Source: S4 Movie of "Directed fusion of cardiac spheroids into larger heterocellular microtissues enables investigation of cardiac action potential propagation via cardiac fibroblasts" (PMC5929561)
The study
The authors grow scaffold-free 3D spheroids from neonatal rat ventricular cardiac myocytes (CM) and cardiac fibroblasts (CF), fuse them into larger microtissues, and study fusion and electrical behaviour by optical mapping and computer modelling.

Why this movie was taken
It is an optical mapping experiment on elongated microtissues, each a row of five spheroids fused for 7 h: two CM spheroids at each end and a center spheroid, Z. Left panel: Z = CM. Middle and right panels: two recordings with Z = CF. Underlined CM means myocytes with 5% fibroblasts added. The tissue is loaded with the voltage-sensitive dye di-4-ANEPPS; colour shows depolarization of the membrane potential (ΔF/F), from black/dark red (low) to yellow/white (high). Tissues are paced at 1 Hz by a microelectrode at the bottom spheroid. No motion blocker was used, so contraction may also affect the signal. Acquired at 979 frames/s; the printed clock runs from 0 to 255 ms. No scale bar; the camera field is 1.2 x 1.2 mm.

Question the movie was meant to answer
After stimulation at the bottom, where and when does membrane potential change along each microtissue, and does this depend on the center spheroid?

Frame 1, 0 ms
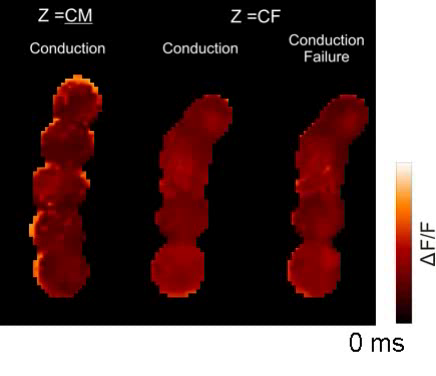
Each microtissue is a chain of five spheroids that may or may not act as one electrical unit. In cardiac muscle generally, a stimulated myocyte opens its sodium channels, fires an action potential, and passes current through gap junctions, so the next cell reaches threshold in turn. Cardiac fibroblasts are not known to fire action potentials of their own (PMC8209389), but when coupled to myocytes they can relay a passive, decaying voltage (PMC12909674), and cultured ventricular fibroblasts can express the sodium channel Nav1.5 (PMC11814334), so a small active contribution is possible. The center spheroid is therefore the test: a myocyte center can regenerate the impulse, whereas a fibroblast center must relay enough current to excite the myocytes beyond it, or conduction stops there.

At 0 ms the tissues are largely at rest, with low di-4-ANEPPS signal through most spheroid interiors and no wavefront crossing any chain. The spheroids have joined but keep notches at their boundaries, so fusion is incomplete after 7 h, and the narrow neck above the paced spheroid in the fibroblast-centered tissues might limit current flow. Those two share almost the same outline, so they are probably one microtissue recorded twice. Their paced spheroids and centers read slightly higher than some neighbours, which could be a first response to the stimulus or a baseline offset. The high rims on the myocyte-centered chain more likely reflect edge motion or normalization than excitation.

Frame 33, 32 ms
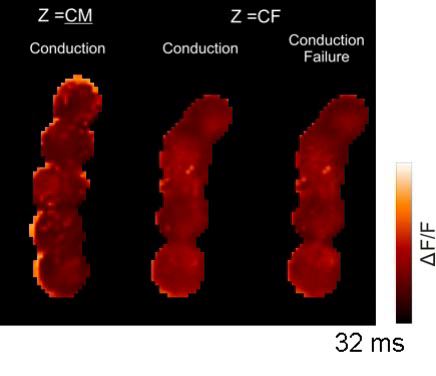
The myocytes in all three microtissues are still at rest. No action potential has started in any paced spheroid and no front has entered a neighbour. In cardiac myocytes generally, the sodium-driven upstroke takes only a few milliseconds, so a captured stimulus should show as an abrupt rise across the paced spheroid. Instead its di-4-ANEPPS signal stays nearly level for 32 ms, so the pacing pulse has probably not yet arrived. The slightly higher level there, which I allowed might be a first response, now looks like a baseline offset.

Small high spots persist or emerge in the fibroblast center at matching places in both recordings, supporting the idea that this is one microtissue. They stay local and recruit no neighbours, so they are more likely uneven dye or normalization noise than fibroblast depolarization. The center spheroid's ability to relay an impulse is therefore still untested.

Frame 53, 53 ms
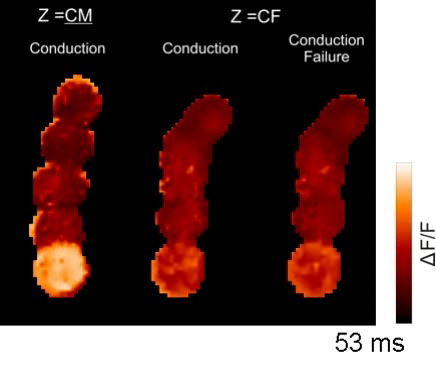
The myocytes of the paced spheroid have now begun to fire in all three recordings. Between 50 and 53 ms their di-4-ANEPPS signal climbs steeply after a nearly level baseline, supporting the earlier idea that the pulse had not yet arrived. In the myocyte-centered chain almost the whole spheroid depolarizes within about 1 ms, between 51 and 52 ms, too abrupt for contraction to be a likely main cause. This fits a sodium-driven upstroke in well-coupled cells, although the electrode may also have excited many cells at once.

The front stops for the moment at the first fusion boundary. The second spheroid there rises only faintly, perhaps from current leaking through gap junctions before its own cells reach threshold. After 7 h, relatively few junctions may cross that interface, which would delay the handoff.

The paced spheroids of the fibroblast-centered tissue rise more slowly and reach a lower, patchy level, either because they are caught mid-upstroke or because their signal is smaller. Both recordings look alike, so initial capture does not yet separate conduction from failure.

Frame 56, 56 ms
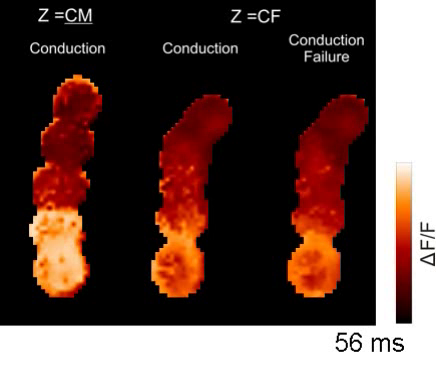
The second myocyte spheroid of the myocyte-centered chain has now fired. Its di-4-ANEPPS signal rises first beside the paced spheroid at 54 ms and reaches the far side by 55 ms, as expected if each activated cell excites the next through gap junctions. The first fusion boundary therefore delayed the front only briefly. At the second boundary, the front has paused for about 1 ms: the center is only faintly raised in spots near the junction, perhaps still charging toward threshold.

In the fibroblast-centered tissue, the paced myocytes kept depolarizing, so they were at least partly mid-upstroke at 53 ms. By 56 ms both recordings show excitation through the narrow neck and into the near side of the second spheroid, so the neck is not what blocks the failing beat. The conducting beat reaches slightly farther into that spheroid. That may hint at stronger local drive, but neither front has yet reached the fibroblasts.

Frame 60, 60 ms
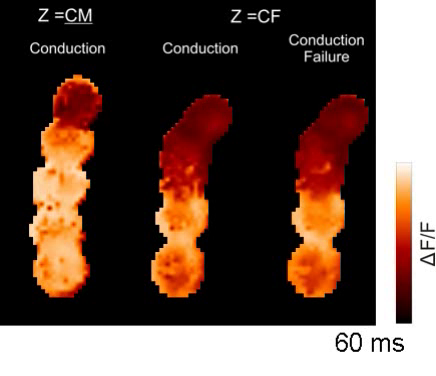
The myocyte center regenerates the impulse, while the fibroblast center holds it up. In the myocyte-centered chain, the center spheroid fires first on one side of its junction at 57 ms and is fully depolarized by 58 ms, so current probably crosses that interface unevenly, where coupling is best. The front lingers about 1 ms at the next boundary, then sweeps into the fourth spheroid, which is on its upstroke at 60 ms. Only the last spheroid is still at rest.

In both fibroblast-centered recordings, the second myocyte spheroid fires by about 57 ms, then the front stays at the fibroblast border for 3 ms. The side of the center next to the muscle rises by less than half as much as that muscle, in both beats alike, as a patchy fringe. Electrotonic spread into cells that lack a strong sodium current would do this, and so might intermingled cells. The far myocytes remain at rest in both. The lead I read as stronger drive has largely vanished, so it is unlikely to decide the outcome.

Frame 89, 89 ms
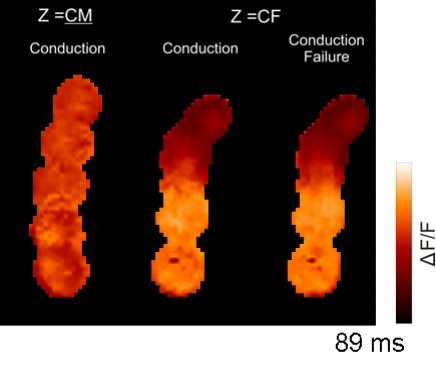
The myocyte-centered chain completes conduction and begins recovering, while the fibroblast center partly depolarizes and then stalls without yet firing the myocytes beyond it. By 63 ms the last myocyte spheroid has depolarized, so the impulse crossed all five spheroids in about 11 ms. The di-4-ANEPPS signal then falls gradually, first toward the paced end, as expected if the cells that fired first repolarize first. The mottling there by 89 ms may be contraction.

In both fibroblast-centered recordings, the two near myocyte spheroids stay strongly depolarized and keep feeding current into the center. Its near side rises over roughly 20–30 ms to about two thirds of the neighbouring muscle's rise, the middle to less than half, and the far side only slightly. This fading gradient favors electrotonic charging over a regenerative front, although contraction could blur the border. By 89 ms the gradient has about the same reach in both beats and has nearly stopped advancing, and the far myocytes are still close to rest, so the outcome remains open. The near myocytes' slower recovery than in the other chain might reflect coupling to fibroblasts, which can prolong action potentials in other preparations, or differences in normalization or motion.

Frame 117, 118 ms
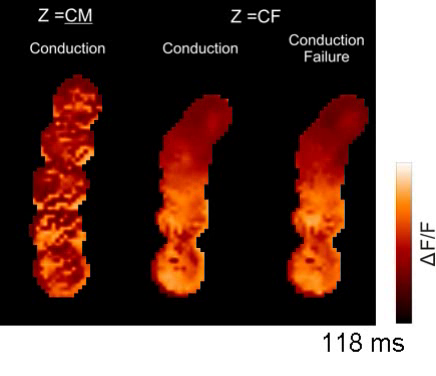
The myocyte-centered chain keeps repolarizing and is probably now contracting, while the fibroblast center still holds the impulse back about 65 ms after capture. In the first chain, the smoother regions of all five spheroids lose di-4-ANEPPS signal, while sharp streaks and spots spread from the paced half to the far end and strengthen in place. Well-coupled neighbours should not hold such different voltages, so dye-rich structures displaced by shortening are the likelier cause. Motion therefore weakens any fine reading of repolarization order, including my earlier paced-end-first one.

In both fibroblast-centered recordings, the near myocytes stay depolarized but dim modestly, and mottling appears around the neck, slightly earlier in the conducting beat. The source is beginning to weaken while the center keeps its graded decay and gains almost nothing, so it is holding a near-steady voltage rather than still charging. The far myocytes have risen slightly and by nearly the same amount in both beats. That would fit subthreshold current through fibroblasts, but motion or drift could do the same, and neither beat has crossed.

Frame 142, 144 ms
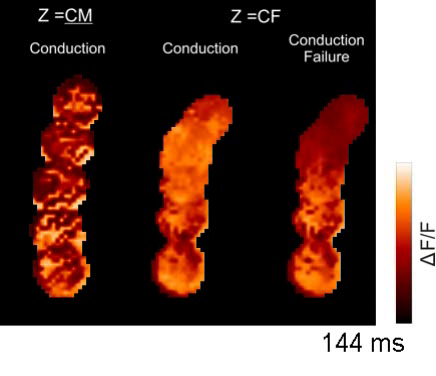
The far myocytes finally fire in the conducting beat, about 87 ms after the second spheroid, against about 6 ms across the myocyte center. Their di-4-ANEPPS signal departs from that of the failing beat only from about 125–130 ms, climbs slowly to about 140 ms, then jumps within about 5 ms, with the outermost tip lagging by about 1 ms at 144 ms. A slow foot followed by an abrupt rise fits myocytes brought gradually to threshold that then fire regeneratively.

The site where they reach threshold is unclear. Relative to their resting levels, the fourth spheroid rises as early and as much as the far edge of the center, and a small spot in the last spheroid brightens from about 137 ms, so no front can be followed across the border. Relay through the fibroblasts remains likely, and in simulated passive fibroblast bridges the distal strand can even fire first away from the junction (PMC5081362), but spontaneous firing of the far myocytes cannot be excluded. The faint rise at 118 ms was equal in both beats, so it was not a sign of coming success.

In the failing beat, the far myocytes do not fire, while the near ones weaken and grow more mottled, probably from contraction. Because the near muscle weakens equally in both, a small difference in far-cell excitability or in the relay might decide the outcome. The myocyte-centered chain changes little, with motion still dominating its signal.

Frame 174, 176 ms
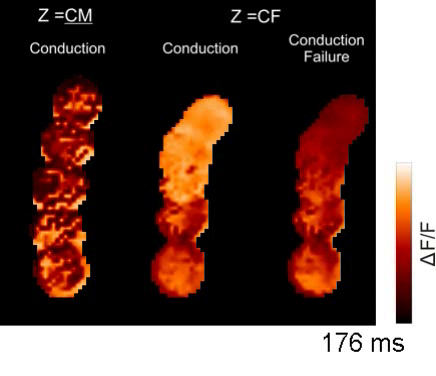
The far myocytes complete their action potential in the conducting beat and now appear to drive the fibroblast center from the other side. The lagging tip has fired by about 147 ms, and all the far muscle is strongly depolarized by 155 ms. The center's di-4-ANEPPS signal then climbs further, first next to the far myocytes and by about 160 ms at its near border, so this second depolarization runs back toward the paced end. It differs from the first one: the earlier steep gradient is gone, and the center now rises almost evenly along its length, above the level the near muscle ever gave it. A passive center already held partly depolarized could add this return current, but a small sodium current in the fibroblasts is another explanation, and motion may inflate the signal.

The near myocytes do not fire again. Their signal stays patchy, and the paced spheroid dims by 176 ms, so they are probably still refractory, or the return current is too weak. Dark spots growing in the center from about 160 ms may mark the far muscle starting to pull on it.

In the failing beat, the center's signal fades as the near myocytes weaken, and the far myocytes have not fired. Losing its source, the center appears to discharge, making late rescue unlikely. The myocyte-centered chain is essentially unchanged.

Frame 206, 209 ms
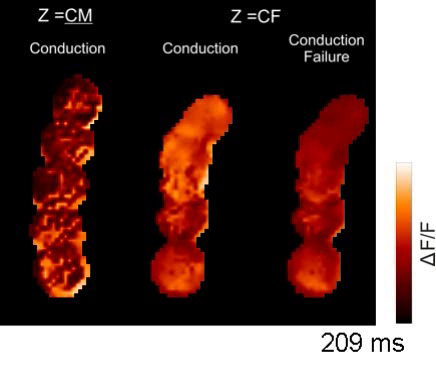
The far myocytes in the conducting beat are now repolarizing, which closes the window for the impulse to echo back. Their di-4-ANEPPS signal falls gradually over this interval, far more slowly than it rose, as expected when outward potassium current overtakes the plateau's inward current. Dark patches spread through the center and along one flank beside a brightening rim, so contraction is probably distorting the signal there, and I would not read a repolarization order from it.

The center dims along with the far myocytes but stays above the near ones, with a sharp step at their border. A passive center following its remaining source would do this, and weak coupling at that border, normalization or motion could sharpen the step. The near myocytes keep fading without firing again, so returning current has not re-excited them.

In the failing beat, the center and near myocytes decline while the far myocytes stay flat, supporting permanent block of this beat. The myocyte-centered chain barely changes, its pattern still dominated by motion.

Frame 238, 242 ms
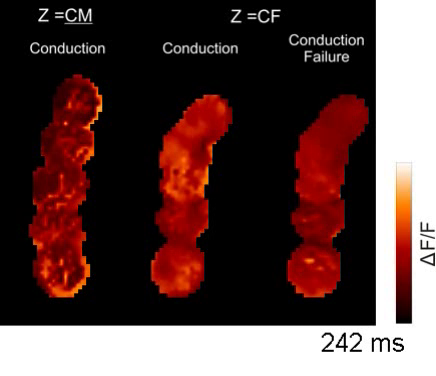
The far myocytes in the conducting beat are approaching rest, and the fibroblast center recovers with them. The di-4-ANEPPS signal falls smoothly through the far end. By 242 ms the center looks higher than the outer far muscle, but it also read higher before the beat; relative to their own resting levels the two now stand about equally high, both at less than half of their peak rise. That fits a center still following its remaining source and gives no clear sign of a separate, slow fibroblast discharge. The center does remain above the second spheroid, which fired much earlier and has nearly recovered. Its persistent dark spots and bright flank mean that motion still distorts the detail.

The second spheroid becomes smoother and dimmer without firing again, so no echo beat appears. In the failing beat, bright spots emerge in the paced spheroid from about 220 ms but recruit no neighbours, which suggests shifting tissue rather than a new action potential. The far myocytes remain silent.

In the myocyte-centered chain, the mottling softens in place, probably because the muscle is relaxing after its contraction.

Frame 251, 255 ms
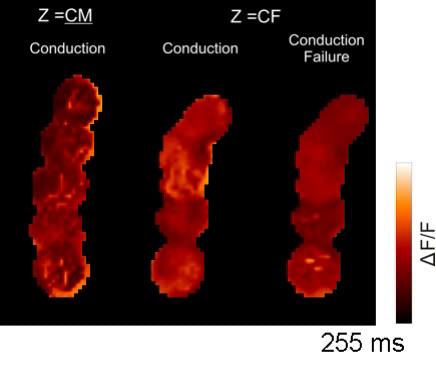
All three recordings end with the muscle recovering and no new excitation. In the conducting beat, the far myocytes and center lose a little more di-4-ANEPPS signal together, while the lower center stays patchy and above the near muscle. In the failing beat, the center is now smooth and near its resting level; it reads slightly above its neighbours as it did before the beat, so this is mainly a baseline offset rather than delayed fibroblast discharge.

The paced spheroid of the failing beat gains sharper streaks that recruit no neighbours, again suggesting motion. The myocyte-centered chain softens slightly as its muscle probably relaxes.

Overall, a myocyte center relayed the impulse in a few milliseconds, whereas with a fibroblast center the far muscle fired over 80 ms later or not at all. That is consistent with a weak relay working close to threshold, but the movie does not show whether the fibroblasts are purely passive or add some sodium current. The next 1 Hz pulse lies beyond this movie, so it cannot show how often this junction fails or what tips the balance.

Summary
Myocytes regenerate the impulse with their own action potentials and pass it on through gap junctions, whereas the fibroblast center relays it weakly, as a voltage that fades with distance. All tissues rest until about 50 ms, then the paced myocytes fire, within about 1 ms (51–52 ms) in the myocyte-centered chain. There the second spheroid fires by 55 ms, the center by 58 ms, the fourth by 61 ms and the last by 63 ms, with pauses of about 1 ms at fusion boundaries. Later mottling is probably contraction.

In both fibroblast-centered recordings, the near myocytes fire by about 57 ms and stay depolarized, while the center charges over 20–30 ms as a fading gradient and then stalls. Both beats look alike until about 125 ms. In one, the far myocytes then rise slowly and fire abruptly at 141–147 ms, after which the center depolarizes again from the far side, reaching its near border by about 160 ms. Center and far muscle then recover together. In the other beat the far myocytes never fire, and the center's signal declines with its source. No echo beat appears by 255 ms.

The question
The movie answers where and when clearly for these three beats, and the effect of the center only partly. With a myocyte center, depolarization crosses all five spheroids in about 11 ms. With a fibroblast center, it stops at the border (57–60 ms), enters the center as a gradient that stalls by about 90 ms, and the far muscle either fires about 87 ms after the second spheroid or does not fire. The equivalent step through the myocyte center takes about 6 ms. This fits dependence on the center, but there is one myocyte-centered recording and probably one fibroblast-centered tissue recorded twice. The far muscle's first firing site cannot be placed, so an independent beat there is not excluded. Motion makes repolarization times uncertain, but not the abrupt upstrokes.

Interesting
1. The fibroblasts may not be purely passive. The first drive leaves a steep gradient in the center, but the second depolarization fills it almost evenly. In a companion simulation from this study, the impulse crosses a fibroblast center when those cells have some sodium conductance and fails without it; another model crosses long fibroblast inserts with no sodium current, with delays up to about 70 ms (PMC5081362). Residual charge or motion could also explain the even rise. Mapping with motion blocked, and with sodium channels silenced only in the fibroblasts, would test it.

2. Nearly identical spread gives opposite outcomes in what looks like one tissue, suggesting a junction near threshold. The near muscle weakens equally in both beats, so loss of the source alone does not explain the difference, which first appears in or near the far muscle. Its excitability or a spontaneous depolarization might decide. Recording the far end without pacing, then over long trains at several rates, would show whether it fires by itself and whether failures alternate or are random.

3. The center depolarizes again from the far side, yet the near myocytes do not re-fire. Return current could permit an echo if the near cells recovered sooner. The return current is plausible; refractoriness as the reason for no echo is a guess. Pacing the far end at varied delays after a near-end beat, with motion blocked, would test both.

